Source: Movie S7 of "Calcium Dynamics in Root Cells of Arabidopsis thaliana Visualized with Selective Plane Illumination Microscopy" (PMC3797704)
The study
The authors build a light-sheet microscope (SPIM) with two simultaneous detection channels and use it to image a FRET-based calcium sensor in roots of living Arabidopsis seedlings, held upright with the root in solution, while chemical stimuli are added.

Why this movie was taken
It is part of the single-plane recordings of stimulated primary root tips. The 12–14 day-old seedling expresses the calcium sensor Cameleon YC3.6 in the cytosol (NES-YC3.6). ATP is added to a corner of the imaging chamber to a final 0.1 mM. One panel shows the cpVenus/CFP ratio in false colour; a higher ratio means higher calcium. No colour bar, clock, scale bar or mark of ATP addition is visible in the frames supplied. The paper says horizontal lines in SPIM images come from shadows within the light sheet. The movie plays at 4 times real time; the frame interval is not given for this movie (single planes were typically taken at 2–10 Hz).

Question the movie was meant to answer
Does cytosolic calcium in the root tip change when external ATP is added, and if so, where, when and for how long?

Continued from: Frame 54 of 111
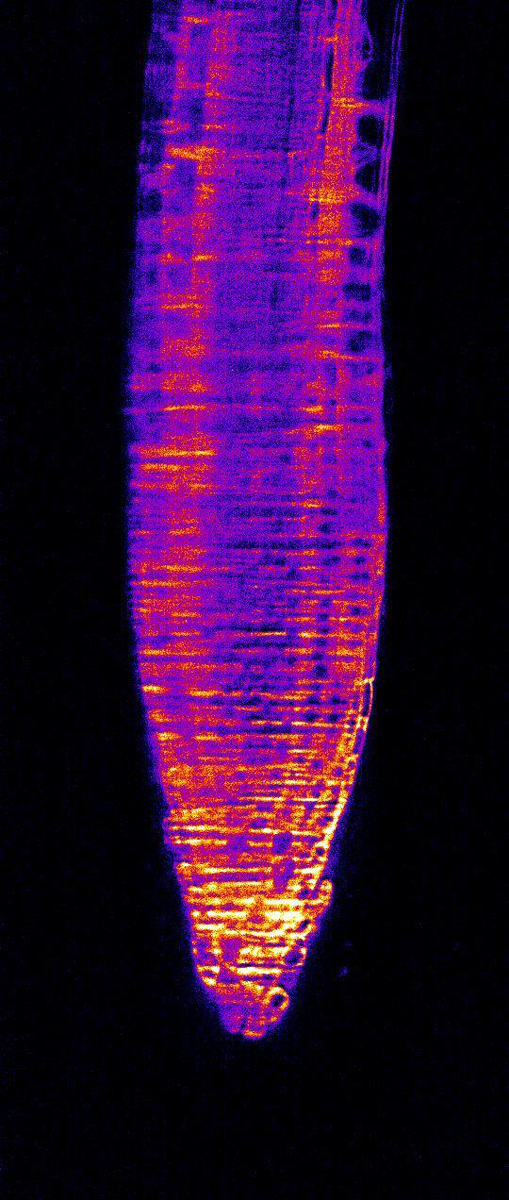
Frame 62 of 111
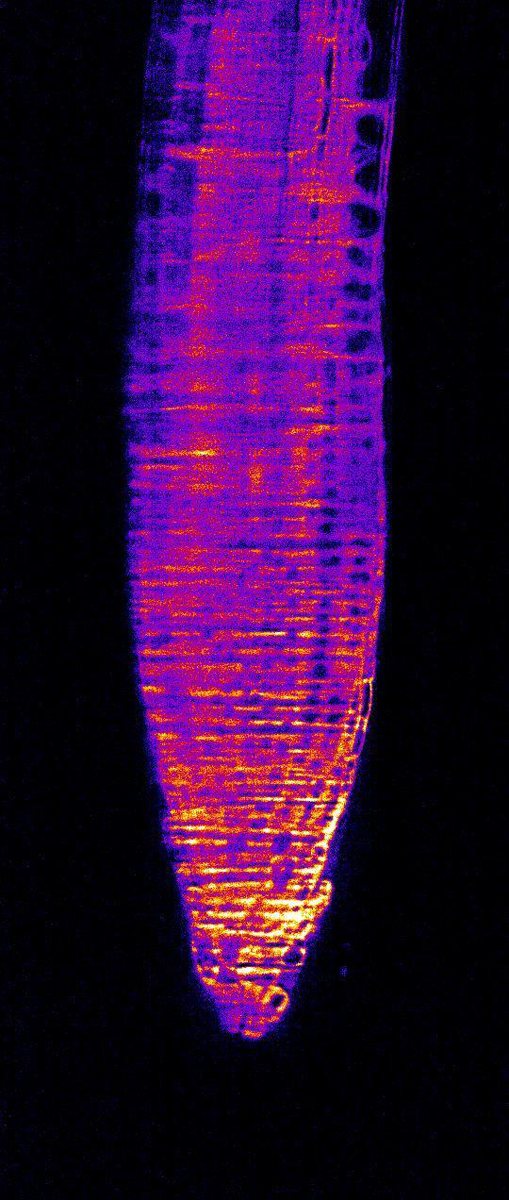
The calcium response has now reached the root's centre while the outer tissues recover. In the elongating region, the NES-YC3.6 ratio rises gradually through the stele, including a distinct strip in one central file. Meanwhile the first cortical file to respond on one flank falls back towards rest, and its inner neighbour begins to fade. The opposite flank's bright files fade too, more slowly. I had suggested that scattered light might explain the central rise, but the centre brightens as its neighbours dim, so central cells are probably responding themselves.

Each layer thus seems to make its own transient, later with depth, as pumps and exchangers clear calcium behind it. ATP diffusing inward through the walls could produce this order, since in other work young root tissue lacks the sealing Casparian strip; a relay between cells remains possible. The meristem core also fills in, evening out the ratio across the root. The cap weakens further and one of its flanks has lost about half of its rise, while the flank that was bright from the start stays high, so recovery at the tip is only partial and uneven.

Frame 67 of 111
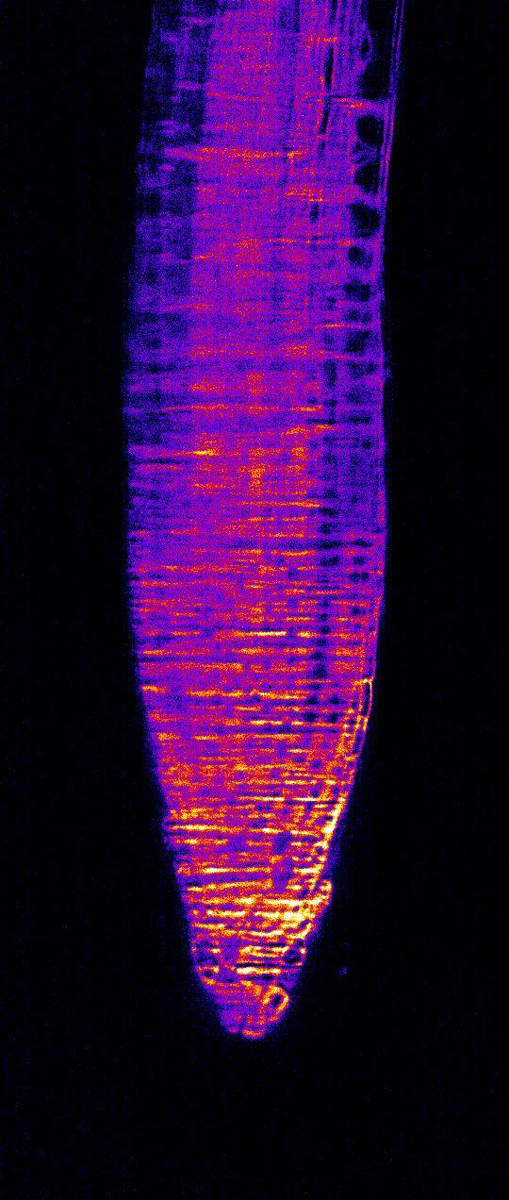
The outer cells of the elongating region are recovering fast enough to reverse the calcium pattern across the root. On one flank, the NES-YC3.6 ratio in the outer files falls further over successive frames, leaving a sharp step against their inner neighbour. That neighbour, probably endodermis or inner cortex, also fades until it nearly matches the stele, and the bright files on the opposite flank decline too. The stele is still rising, and the core rises strongly toward the meristem, so calcium entry there probably still exceeds export and the highest calcium outside the tip now lies at the centre.

Outlines stay fixed, so this is not a focus shift. Pumps and exchangers are probably clearing calcium in the order the layers responded. If ATP is still in the solution, outer cells are recovering in its presence, which would point to desensitised receptors or closing channels, though ATP breakdown by wall enzymes could do the same. The tip's flank near the cap remains high, clearing far more slowly.

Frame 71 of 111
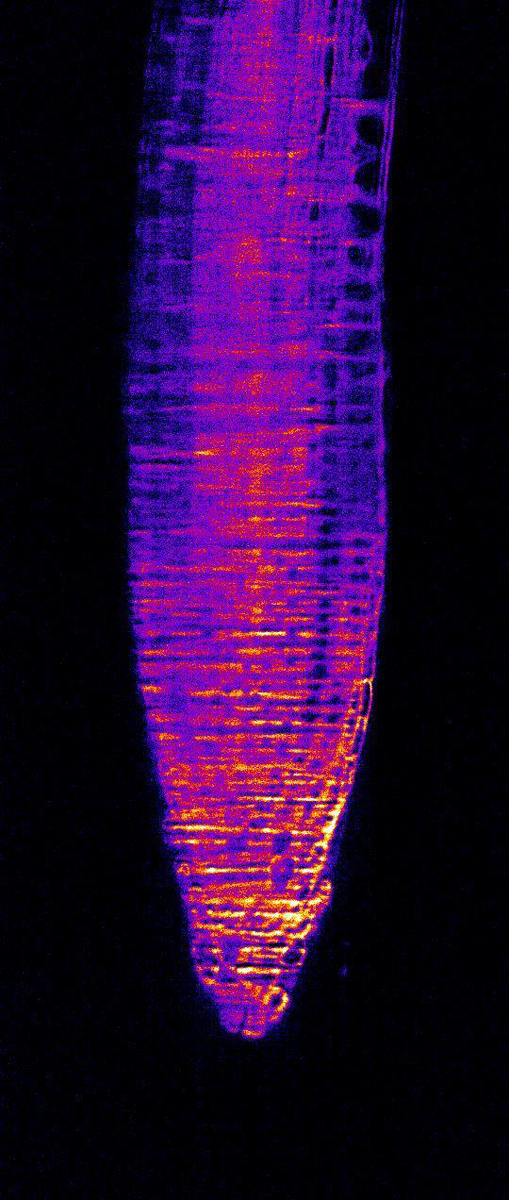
Calcium clearance continues from the outside inward, leaving the stele as the main site of raised calcium in the elongating region. On both flanks the NES-YC3.6 ratio slips further in the outer files until they are close to rest, and the inner neighbour, probably endodermis or inner cortex, fades with them. The ratio holds or still edges up in a central strip of the stele, which stands out more as its surroundings dim. Light scattered from neighbours should have fallen with them, so this again favours a response by the central cells themselves.

Recovery also continues in the outer cells on both sides of the meristem, further advanced on the flank away from the bright strip, while the core stays raised. These falls are slow and smooth compared with the earlier onset at the tip, as expected if pumps and exchangers only modestly outpace a waning entry. The flank by the cap remains high, so its cells may have more persistent entry, weaker export or a higher baseline.

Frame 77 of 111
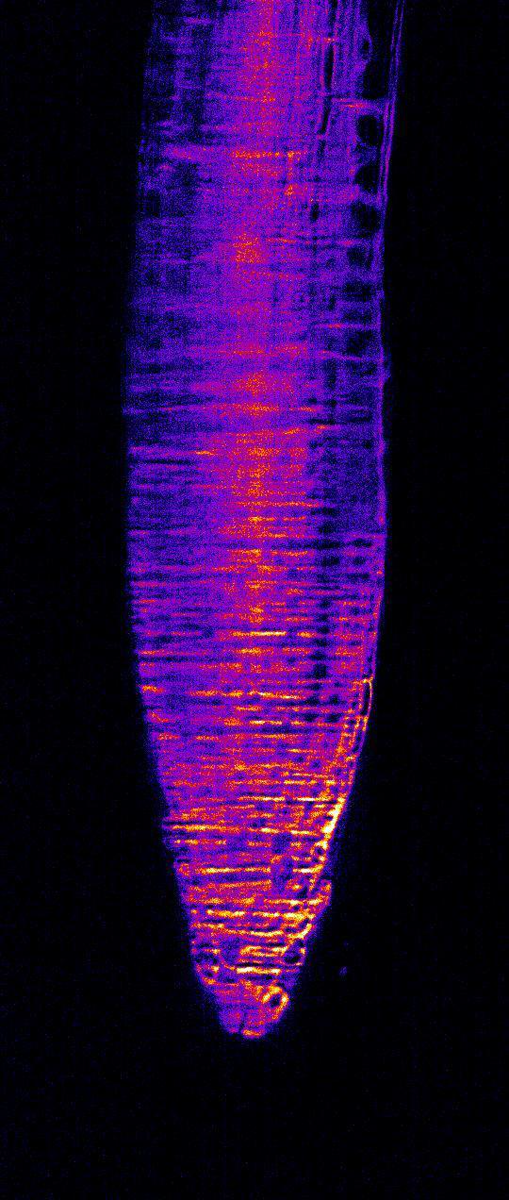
The inner neighbour file on one flank is now clearing its calcium, so recovery has advanced another layer toward the stele. Over successive frames its NES-YC3.6 ratio falls smoothly toward that of the outer files, and the sharp step between them softens until it is hardly distinguishable. This file, probably endodermis or inner cortex, responded after its outer neighbour and now recovers after it, as expected if each layer runs a similar transient with a delayed start.

The raised zone narrows to the central strip of the stele, which largely holds its ratio. On the opposite flank the inner boundary stays visible because cells there fade less, so the two sides still differ in timing, perhaps from uneven ATP arrival. Beside the meristem, the outer cells on the more recovered flank also slip lower, while the core and the flank near the cap remain high. Export probably exceeds entry in a widening outer shell, but not yet clearly at the centre.

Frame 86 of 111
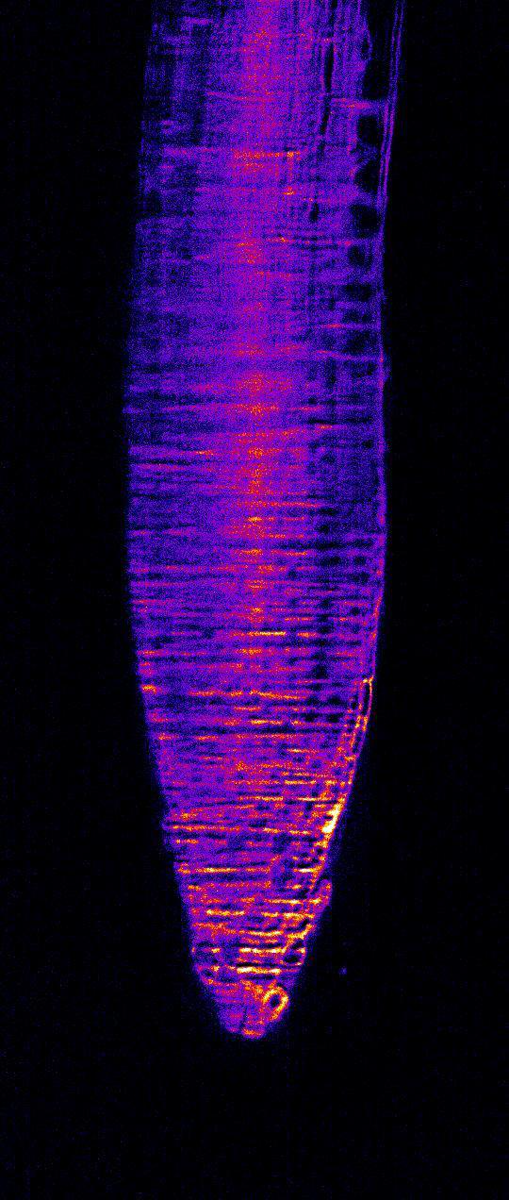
Recovery has now reached the centre of the root: the stele and meristem core are clearing calcium too. The NES-YC3.6 ratio in the elongating region's central strip, which had largely held, slips gradually over successive frames and narrows to a thin, broken line, while the files around it, now nearly uniform, approach rest. The last layer to respond is thus the last to decline, completing the outside-to-inside order.

Beside the meristem, the outer block and the core fade together, so export probably exceeds entry across most of the tissue. The decline is smooth and outlines stay fixed, which argues against a focus shift; slow bleaching of cpVenus could add slightly to it.

The flank by the cap is now clearing as well. Its broad band of cells falls clearly, but the thin bright strip at the surface still keeps about half of its rise, more than any other outer cells. A prolonged ATP response therefore sits there on top of a baseline that was already high. The ringed cap cell does not fall, so its signal is mostly its own high baseline, real or optical.

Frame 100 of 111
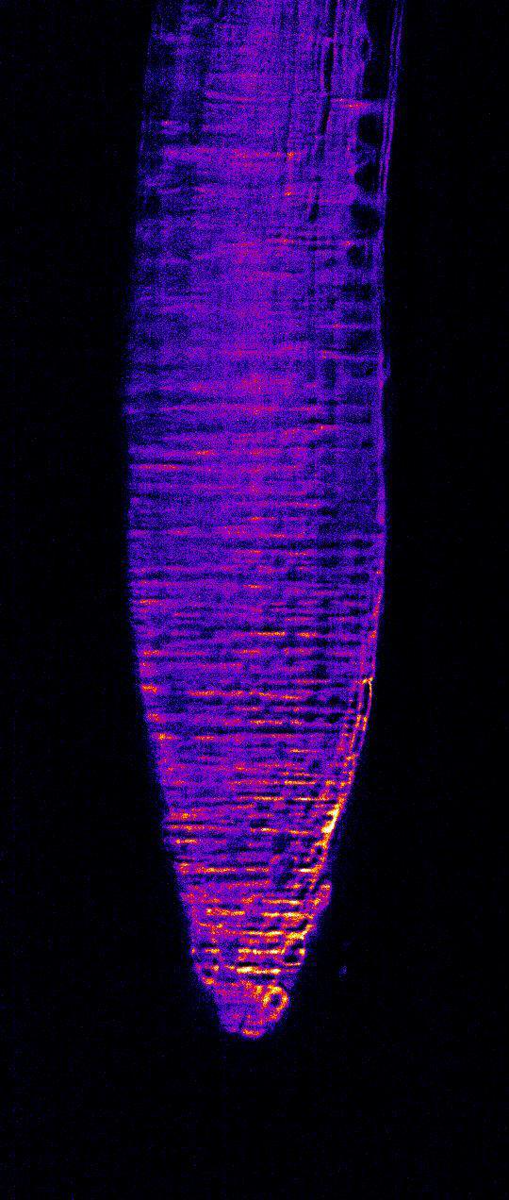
The centre of the root is completing its recovery, so the main ATP response is ending as one transient in each layer. The NES-YC3.6 ratio in the stele's thin strip fades smoothly until only a faint central trace remains above the neighbouring files, and the meristem core falls with it, leaving mainly the fixed shadow lines seen before the response. The fall is most evident early and then slows, as expected when pumps and exchangers bring cytosolic calcium close to rest and have less excess to remove.

No layer makes a second clear rise, although ATP was probably not washed out. Only the outer cells beside the meristem, on the flank away from the bright strip, creep up by less than a tenth of their earlier response, too little to separate renewed entry from an optical change. Elsewhere cells may have desensitised receptors or closed channels, or wall enzymes may have degraded the ATP; a second dose would help separate these.

The flank by the cap keeps falling toward its own high baseline, the bright strip most of all, so its response was long but not permanent. The ringed cap cell shows no such decline.

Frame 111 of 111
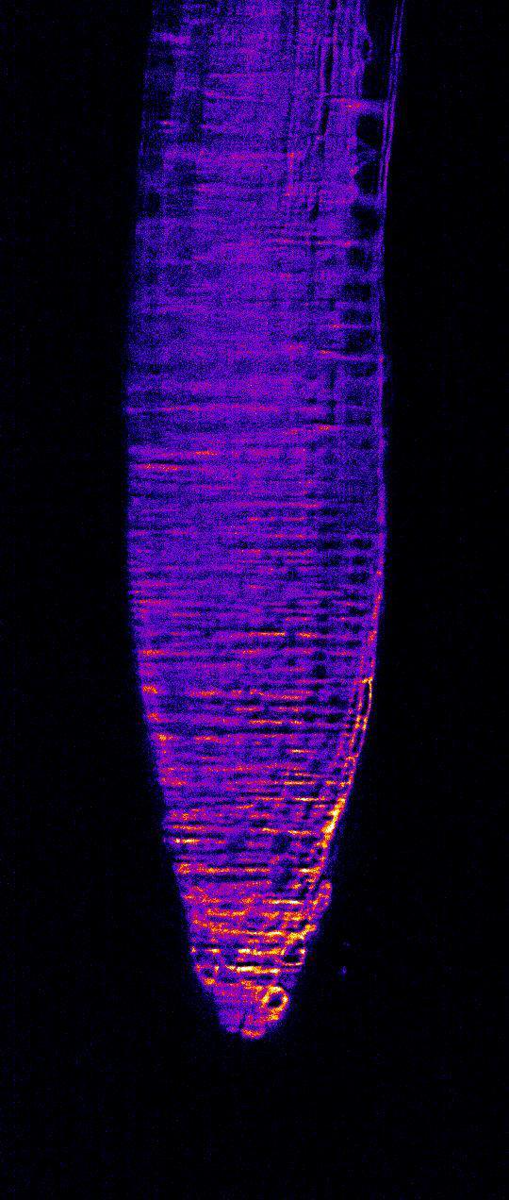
The stele is clearing the last of its extra calcium, and the elongating region is back near rest. The central strip, still faintly above its neighbours at the start of the interval, fades gradually until the NES-YC3.6 ratio is almost even across the root. What remains is mostly fixed shadow lines, and the still cell outlines argue against a focus shift. Entry and export are therefore probably near balance again, as before the response.

The meristem core dims only slightly, while the cap, its bright flank and the ringed cap cell settle close to their high baselines. The outer cells beside the meristem on the other flank stay slightly above theirs, so recovery is not quite complete there.

Across the movie, the root tip thus made one main transient that began in the cap and outer cells and reached the stele later. Across the root the layers recovered in the order they responded. Along it they did not, since outer elongating cells responded after the tip yet returned to rest sooner. Rises were much faster than falls in the outer cells, but nearly as slow as falls in the stele. ATP is the likely trigger, but without a mark of its addition or a mock addition, these frames alone cannot prove it. They also do not separate ATP diffusing inward from a cell-to-cell relay.

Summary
Root cells keep cytosolic calcium low by balancing entry against export into the wall, vacuole and ER. NES-YC3.6 reports this balance. No frame interval is given, so times are frame numbers. Through about frame 27 the root stayed near rest; changes from frame 18 mostly fit small root movements and light-sheet shadows. Similar blurring precedes the response in the companion glutamate recording, so it probably marks the addition. Calcium began rising in the cap and its flanks at about frames 28–29. Outer cells then followed away from the tip, half-risen near frame 34 beside the meristem and near 39 in the elongating region of one flank. A file just inside, probably cortex, followed at about frame 40. The response moved inward, reaching the stele by frames 54–62 and peaking there at about frames 72–77. Outer cells beside the meristem levelled off by frame 45 and were clearly recovering by 54. Most tissue was near rest by frames 100–111. Export probably overtook a waning entry in each layer; in other work, roots lacking the pump ACA8 recover more slowly from ATP (PMC5853299). ATP probably acts through DORN1 (PMC6943698), but the movie does not show the receptor or the calcium source.

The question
Partly answered. Cytosolic calcium clearly changes: the ratio rises in the cap and flanks by frame 31, in outer and cortical cells of the elongating region by frame 40, and in the stele by frame 62. Recovery runs from outside inward, with a near return to rest by frame 111. The response lasts about 75–80 frames across the root, but about 20 at half height in the first elongating files and 30–40 in the stele; without the frame interval this cannot be given in seconds. ATP is the likely trigger, but its addition is unmarked and no mock addition is shown. That matters because control solution alone can raise root calcium, later and less than ATP does (PMC7503278). A single ratio panel also leaves some optical uncertainty. The flank near the cap has a high baseline, with a real, slowly clearing response on top.

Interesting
1. The response crosses the root layer by layer, and the stele's transient is slower than the outer files'. With glutamate, in what appears to be the same root and plane, the outer layers respond but the stele hardly does, so a strong outer response does not by itself carry the signal to the centre. ATP may diffuse inward, or cells may relay a signal; calcium waves leaving an ATP-treated apex are reported (PMC10286661). The order is fairly certain, though vacuole-filled outer cells on one flank lagged the file inside them. The mechanism is not. Layer-specific DORN1 rescue in a *dorn1* mutant, with fluorescent-tracer timing, could separate these.

2. Around frames 35–40, the outer response steps down abruptly on one flank; cells beyond the step rise later and less. The glutamate response steps down at the same level, so the edge probably belongs to the cells or the optics rather than to how ATP arrived. I am moderately sure, since shadows may sharpen it. Imaging the same edge from another side, with a membrane marker, would separate cells from optics.

3. The outermost apex dims by frame 31 as the cap just behind it brightens, then rises only weakly and never regains its starting level. It also dims during the glutamate recording, so a plane shift or bleaching probably explains much of this. These old cap cells may still have fewer receptors or be close to shedding. I am unsure. A viability dye, receptor reporter and calcium ionophore, imaged in several planes, could test this.

